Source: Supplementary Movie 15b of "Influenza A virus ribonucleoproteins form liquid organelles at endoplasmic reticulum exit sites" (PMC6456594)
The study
The authors film live A549 cells (human alveolar epithelial line) infected with influenza A virus, to examine the physical properties of viral inclusions, cytosolic spots containing viral ribonucleoproteins (vRNPs: viral RNA, nucleoprotein NP and the polymerase PB1, PB2 and PA).

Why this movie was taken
It is part of a series in which infected cells receive regular medium, water (hypotonic shock) or 5% 1,6-hexanediol, an aliphatic alcohol used to help tell liquid-like from solid-like condensates. The file order and text indicate this is the recording after hexanediol addition; 15a would be the one before. The virus is PR8 encoding PA-GFP, so the greyscale signal reports the polymerase subunit PA. Single panel, live fluorescence imaging, about 10-16 h after infection. The printed clock runs 00:00 to 10:00, read as min:s (301 frames, about 2 s apart). Scale bar 10 µm. The full description of this movie was not available, so the exact moment of addition relative to 00:00 is unsure.

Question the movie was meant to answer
Does the PA-GFP signal in an infected cell change during exposure to hexanediol, and if so where, when and how?

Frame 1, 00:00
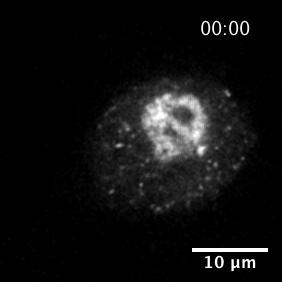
This A549 cell is making influenza genomes in its nucleus and sending them out for assembly. The viral polymerase, including PA, is imported into the nucleus, where it transcribes and copies the eight RNA segments. Progeny vRNPs are then exported and, as known from other work, associate with Rab11-bearing membranes and gather in cytosolic inclusions near ER exit sites, possible places for the segments to meet before packaging. PA-GFP reports PA in any form, so a spot is probably a vRNP cluster, while diffuse signal may include free polymerase.

At 00:00 PA is most concentrated in the nucleus, about 8-9 µm across, where it is unevenly distributed and largely excluded from a round region, probably a nucleolus. Export seems to be under way: the dim cytoplasm holds many small puncta out to the cell edge, plus a larger body of about 1 µm against the nucleus, either an inclusion or a nuclear protrusion.

Hexanediol weakens the mainly hydrophobic contacts that hold many liquid-like condensates together, so the test is whether these puncta dissolve, persist or reorganise. It also perturbs membranes and can harm cells, so persistence or loss alone won't settle their material state. The alcohol may already be present, so this frame isn't a sure untreated baseline.

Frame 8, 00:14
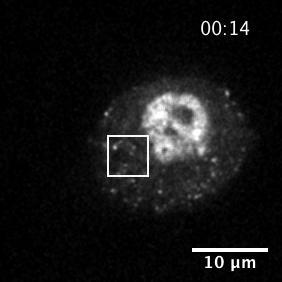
The cytoplasmic vRNP clusters survive these 14 s, with no general dissolution into the cytosol. Several puncta can still be matched near their starting places, including ones at the cell margin and one beside the nucleus that shifts by only about half a micrometre. Others brighten, fade or change neighbours from frame to frame, as expected if small clusters jostle, travel on Rab11 membranes or pass through the focal plane; 2 s sampling can't separate these.

The roughly 1 µm body against the nucleus is the possible exception: it stands out at first, then becomes dimmer and less distinct by 00:14. It may be losing PA or simply moving out of focus, so this isn't yet evidence of dissolution. Nuclear PA keeps its pattern and nucleolus-like exclusion, so no gross leakage from the nucleus is apparent.

The authors' box now marks cytoplasm beside the nucleus that holds a few small puncta. Either hexanediol hasn't acted on these clusters yet, or they resist it over this short time.

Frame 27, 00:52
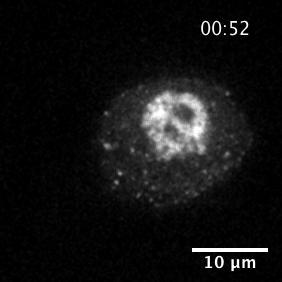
Most vRNP clusters still hold together at 00:52, so the cytoplasm shows no abrupt dissolution. The puncta at the upper cell margins stay close to their starting positions throughout, though they end dimmer. On the side of the boxed region, a neighbouring pair beyond the nucleus stays recognisable over the last 10 s or so, and a cluster near the edge is brighter by the end. Many puncta below the nucleus look fainter against the diffuse PA. That could be early loss of PA from clusters, but focus, movement and bleaching explain it equally well.

The cell is beginning to pull in: its lower margin moves roughly half a micrometre to a micrometre toward the nucleus, mostly after 00:38, so some puncta there may be displaced and not lost.

The nucleus keeps its large nucleolus-like exclusion, while its lower lobe gradually dims and its small PA-poor hole becomes indistinct. A slight tilt or shape change of the nucleus probably accounts for this better than PA escaping, because no matching rise in cytosolic PA is clear. If hexanediol is already acting, its effect on these small clusters is partial or slow so far.

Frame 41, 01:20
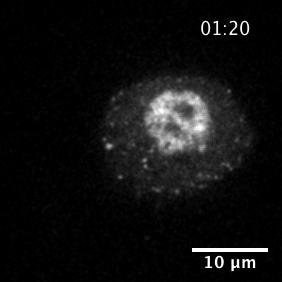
The vRNP clusters resist wholesale dissolution at 01:20, but their number is starting to fall while the cell keeps pulling in. Countable puncta are down by roughly a fifth to a quarter from the start. The brightest cluster at the cell edge, on the side of the earlier boxed region, stays in place and looks more compact, and a punctum at the opposite upper margin persists too. Below the nucleus, two puncta become conspicuous at about 01:02-01:10, nearly touch, and remain a resolvable pair to the end. They may be neighbouring or briefly touching vRNP clusters, but no fusion is evident. Of the older pair farther out, only one remains clear, which could mean loss of PA or movement out of focus.

The lower margin moves another 1-2 µm toward the nucleus, most on the boxed side, and the cell's outline now covers about 13% less area than at the start. This suggests retraction or rounding, perhaps from hexanediol stress, and a focal shift could add to it. Nuclear PA dims slightly, but the small PA-poor hole is distinct again, supporting tilt or focus over lasting reorganisation there.

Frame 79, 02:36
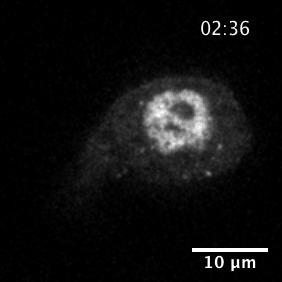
The vRNP clusters now give way, and the cytoplasm goes from speckled at 01:20 to mostly smooth by 01:58. The fall is steepest just after 01:20, when bright puncta roughly halve within about 20 s. Nuclear PA stays bright with nearly unchanged sharpness, so bleaching or a large focus shift is an unlikely sole cause. Hexanediol probably weakens the contacts holding small clusters together, as it dissolves native influenza inclusions in A549 cells [PMC10154025], although no rise in diffuse PA is seen to prove it here.

Larger clusters last longer. The pair below the nucleus merges into an irregular, then elongated body by 01:58 and a single round spot by 02:10, about as bright in total as the two together. That suggests liquid-like fusion, though overlap could mimic it; the spot then halves in brightness and is lost by 02:36. The cluster at the cell edge stays bright to 02:18, then drops within a few seconds to a faint smear that lasts to about 02:34.

The cell also changes shape. Its lower margin retracts further, and a dim patch of PA without puncta appears several micrometres outside the boxed-side margin from about 01:50-02:00. It joins the cell only at about 02:14-02:22, so it is probably a protrusion, perhaps a bleb, that first lies out of the focal plane. The edge cluster fades just as this connection fills, so that loss may be displacement and not dissolution.

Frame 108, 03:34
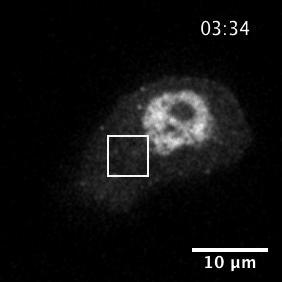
The cytoplasm stays largely cleared of vRNP clusters for this further minute, so the loss isn't a brief focus excursion, and no broad reassembly is visible. The authors' box again marks cytoplasm beside the nucleus, now almost smooth where a few puncta were seen at 00:14. Dissolution of weak contacts by hexanediol remains the likeliest reading, though reshaping of the cell could contribute.

A minority resists: one punctum beside the nucleus lasts throughout, and others at the nearby margin become visible and persist. The brightest at the lower margin stays in place but fades gradually. The survivors may be more tightly packed or membrane-bound vRNPs, or may be dissolving more slowly.

The faint extension broadens into a blunt lobe filled with diffuse PA, as if cytosol is moving into it. Continued retention of cytosolic PA argues against gross membrane rupture. Nuclear PA keeps its nucleolus-like exclusion, while the nucleus's lower edge becomes more slanted, probably as the nucleus tilts or deforms with the cell.

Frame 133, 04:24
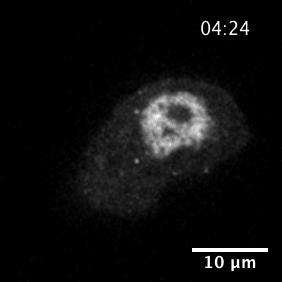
The cell still holds few vRNP clusters, but the cytoplasm is not irreversibly empty: two isolated puncta stand out in the cleared region. One, at the base of the lobe, brightens by about 03:36, drifts about 1 µm toward the nucleus just after 04:00 and is faint again by 04:24. The other emerges near the nucleus at about 04:08 and brightens through 04:24, within the area boxed earlier. They could be resistant clusters carried into focus by cytoplasmic flow, or local reassembly; two puncta don't show that the population is recovering.

The survivors beside the nucleus and at the lower margin stay near their places. The lower-margin one brightens again after its fade, which points to movement through focus more than slow dissolution, so some PA-containing structures withstand at least a minute of these conditions. A weaker punctum at the side margin fades.

The lobe grows broader and rounder while keeping its diffuse PA, leaving a concave margin where it meets the cell body. This fits cytosol pushing into a bleb-like protrusion of an intact cell. The nucleus keeps its PA and exclusions, but its lower edge becomes more indented, probably by the same reshaping.

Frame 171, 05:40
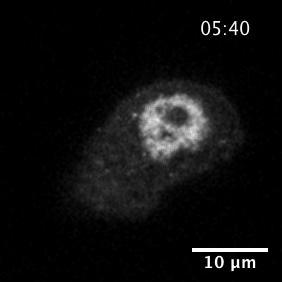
The remaining vRNP clusters are still being lost or leaving the focal plane one by one, and the cell has not rebuilt its speckled cytoplasm. The punctum at the lobe's base returns by about 04:32 and is gone again by about 04:50. The one that emerged near the nucleus dims at 04:36, recovers through 05:14, then fades and is gone by 05:40. Brightness that returns like this suggests movement through focus, so neither final loss is clean evidence of dissolution. The lower-margin survivor weakens more steadily after 04:50 and is lost by about 05:30; it may be losing PA, but it has faded and recovered before. The one beside the nucleus persists throughout, probably a more resistant or membrane-bound assembly.

New puncta appear from about 04:54 near the lobe's base and by about 05:06 on the opposite side of the nucleus, but fade by 05:40; they could be brief reassembly or clusters drifting into view.

The lobe merges with the cell body as the concave margin between them fills out, while the opposite margin pulls in by just under 1 µm, suggesting cytosol is still redistributing. Nuclear PA stays retained, and its nucleolus-like exclusion keeps its area of about 5 µm².

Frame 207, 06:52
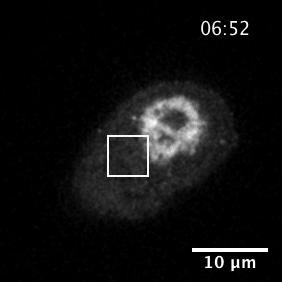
The cell has settled into a smooth cytoplasm with almost no vRNP clusters, and the population shows no sign of recovering several minutes after most puncta disappeared. The boxed cytoplasm beside the nucleus is nearly uniform at 06:52, and the weak puncta in the lobe and below the nucleus blend into diffuse PA by about 06:16. The punctum against the nucleus still holds its place, so at least one PA-containing structure resists what removed most of the others. A punctum on the opposite side of the nucleus is lost from view around 06:16 and seen again at 06:52, which suggests movement through focus more than dissolution and reassembly.

The concave margin fills in until lobe and body form one oval, while the opposite margin draws in by roughly 1 µm, as cytosol probably continues to redistribute within an intact membrane. The nucleus narrows slightly, but its nucleolus-like exclusion and the patchiness of nuclear PA stay essentially the same, so the nuclear pool shows no reorganisation to match the cytoplasmic loss. A small PA-rich bump becomes visible at the lower nuclear corner late in this interval.

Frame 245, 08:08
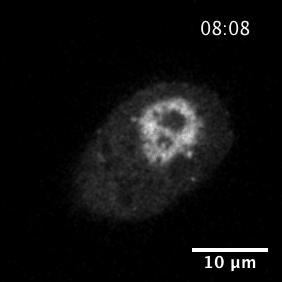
The cell remains in its cleared state, and the vRNP cluster population still shows no general recovery at 08:08. If hexanediol is still present, as seems likely, this is what continued weakening of cluster contacts would produce, so the lack of recovery says nothing about whether the loss is reversible.

The punctum beside the nucleus persists throughout, supporting a resistant minority. Another near the lower margin becomes clear by about 07:06, weakens around 07:42 and is distinct again at 08:08, nearly in place. That fits a tethered structure moving through focus better than repeated dissolution and assembly. The punctum on the far side of the nucleus fades from view.

At the nucleus's lower corner, a small PA-rich knob becomes distinct from about 07:10 and brightens steadily. It may be a nuclear protrusion brought out by deformation, or an inclusion against the envelope. Cell shape changes have largely slowed, and nuclear PA remains retained with both main exclusions. In the former lobe, a PA-poor patch roughly 1.5-2 µm across is clear by about 08:00, with signal about 40% below its surroundings. It is probably an organelle or vacuole that excludes PA, either newly swollen under hexanediol stress or carried into the focal plane.

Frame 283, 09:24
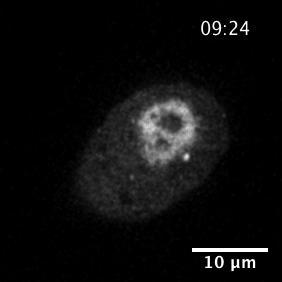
The cytoplasm stays cleared of most vRNP clusters, but one compact PA-rich body now separates visibly from the nucleus. The knob at the lower nuclear corner gains a dark gap from the main nuclear signal by about 08:34, then grows brighter and rounder, and at 09:24 it outshines the nucleus beside it. This weakens my idea of a simple nuclear protrusion, though a thin connection out of plane is still possible. It may be a cytoplasmic inclusion that resists hexanediol, or PA newly condensing there. The body narrows slightly as its peak brightens, while its total signal barely changes, so sharper focus or compaction explains the brightening better than growth.

The nucleus shrinks a little in section, by about 4%, which may help open the gap. The boxed cytoplasm is still smooth at 08:34. The lower-margin punctum fades by 08:20, while a faint one below the nucleus is distinct from about 08:40 and stays nearly in place. The long-lived punctum beside the nucleus remains but is dimmer. These isolated changes aren't population recovery. The PA-poor patch in the former lobe persists, as expected of an organelle or vacuole and not of noise. The cell margin on the nuclear side draws in slightly, and the nucleus retains PA and its exclusions.

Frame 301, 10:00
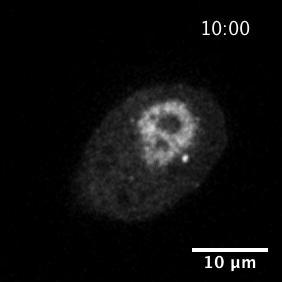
The infected cell ends the recording in the cleared state, with no recovery of its vRNP cluster population. The PA-rich body beside the nucleus stays bright and round, about 0.8 µm across. It holds its size through these 36 s and shifts only about 0.2 µm, so it isn't visibly growing or dissolving. Its nearly stable spacing from the nucleus suggests it is tethered there, or that both drift together.

The puncta beside and below the nucleus also keep their places. The lower one nearly vanishes at 09:48, returns at 09:54 and is faint again at 10:00, which fits movement through focus. A small punctum at the nearby margin is visible from about 09:48 to the end. Nuclear PA and its exclusions are unchanged, and the PA-poor patch in the former lobe remains.

Overall, most small clusters were lost between about 01:20 and 02:36, the fall being steepest in the first half-minute, while a few assemblies resisted. What appears to be the same cell, filmed for five minutes before addition, kept its cluster number steady, so bleaching or ordinary movement alone is an unlikely cause. This fits largely liquid-like contacts weakened by hexanediol, but cell reshaping and the lack of a washout leave that reading unproven.

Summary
In an infected cell, the polymerase containing PA copies viral RNA in the nucleus. Progeny vRNPs are exported and, as known from other work, gather in cytosolic inclusions near Rab11 membranes and ER exit sites [PMC10695400]. At 00:00 this cell has PA-rich nuclear signal with a nucleolus-like exclusion and many small cytoplasmic puncta. The puncta largely persist to 01:20, falling by about a fifth to a quarter, while the cell pulls in from about 00:30. Between 01:20 and 02:36 most disappear, fastest in the first half-minute: the cytoplasm is mostly smooth by 01:58, and brighter clusters last until about 02:18-02:36. A pair below the nucleus becomes one round spot before vanishing, possibly by fusion. A dim protrusion appears outside the cell from about 01:50-02:00, joins it by 02:22, broadens into a blunt PA-filled lobe and merges with the body into an oval by 06:52. A few puncta resist or reappear, but the population doesn't recover by 10:00. A knob at the lower nuclear corner, distinct from about 07:10, separates by 08:34 as a bright, compact body, and a PA-poor patch persists in the former lobe from about 08:00. Nuclear PA is retained throughout, though it ends about a quarter dimmer, roughly as expected from the bleaching rate before addition.

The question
Largely answered for this cell. PA-GFP clearly changes in the cytoplasm: puncta abundant at 00:00 are mostly lost by 02:36, and the cytoplasm is still nearly smooth at 04:24, 06:52 and 10:00. The nuclear pattern broadly persists, and a few cytoplasmic assemblies remain. In the companion recording 15a, apparently the same cell before addition, bright puncta stay at a steady number for five minutes despite similar nuclear dimming. Dissolution of weakly held clusters by hexanediol is therefore the likeliest explanation, in line with its effect on native inclusions in A549 cells [PMC10154025]; the sharp nuclear signal also argues against gross defocus. The movie doesn't prove it: the cell reshapes over the same period, no rise in diffuse PA is seen, the exact time of addition is uncertain, and there is no washout. Reversibility is untested.

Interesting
1. A PA-rich body of about 1 µm lies at the same nuclear corner at 00:00 and 10:00. It fades into a dim nuclear stub by about 02:20, is barely distinct at 04:24, then sharpens again from about 06:30. It narrows as it brightens, with little gain in total signal after 07:30, so better focus or compaction explains its return better than growth. It may be one resistant structure, perhaps vRNPs on clustered Rab11 membranes, or newly condensed PA. Confidence that it is the same body is moderate. Volumetric imaging with NP, Rab11, centrosome and nuclear envelope markers, plus photobleaching, would test this.

2. Nuclear PA keeps its uneven texture and exclusions while cytoplasmic puncta vanish. The nucleus also gets smaller in section: about 78 µm² at the end of 15a, 68 at 00:00, 62-63 from about 02:00 and 58 at 10:00. Hexanediol at 5% immobilises and condenses chromatin in other human cells [PMC7898662], so chromatin-bound PA could be held in place and not simply insensitive. Focus and tilt also contribute. The difference is clear; the cause is a guess. Chromatin and nucleolar markers with dose-matched photobleaching would help.

3. The cell's outline loses about 18% of its area by 02:00, before a bleb-like lobe joins it and they merge into an oval. Hexanediol may disturb the cortex or membrane (moderate confidence), and this could itself displace clusters: the bright edge cluster fades just as the lobe connects. Testing needs uninfected treated cells, actin and membrane markers, a viability dye, and washout.

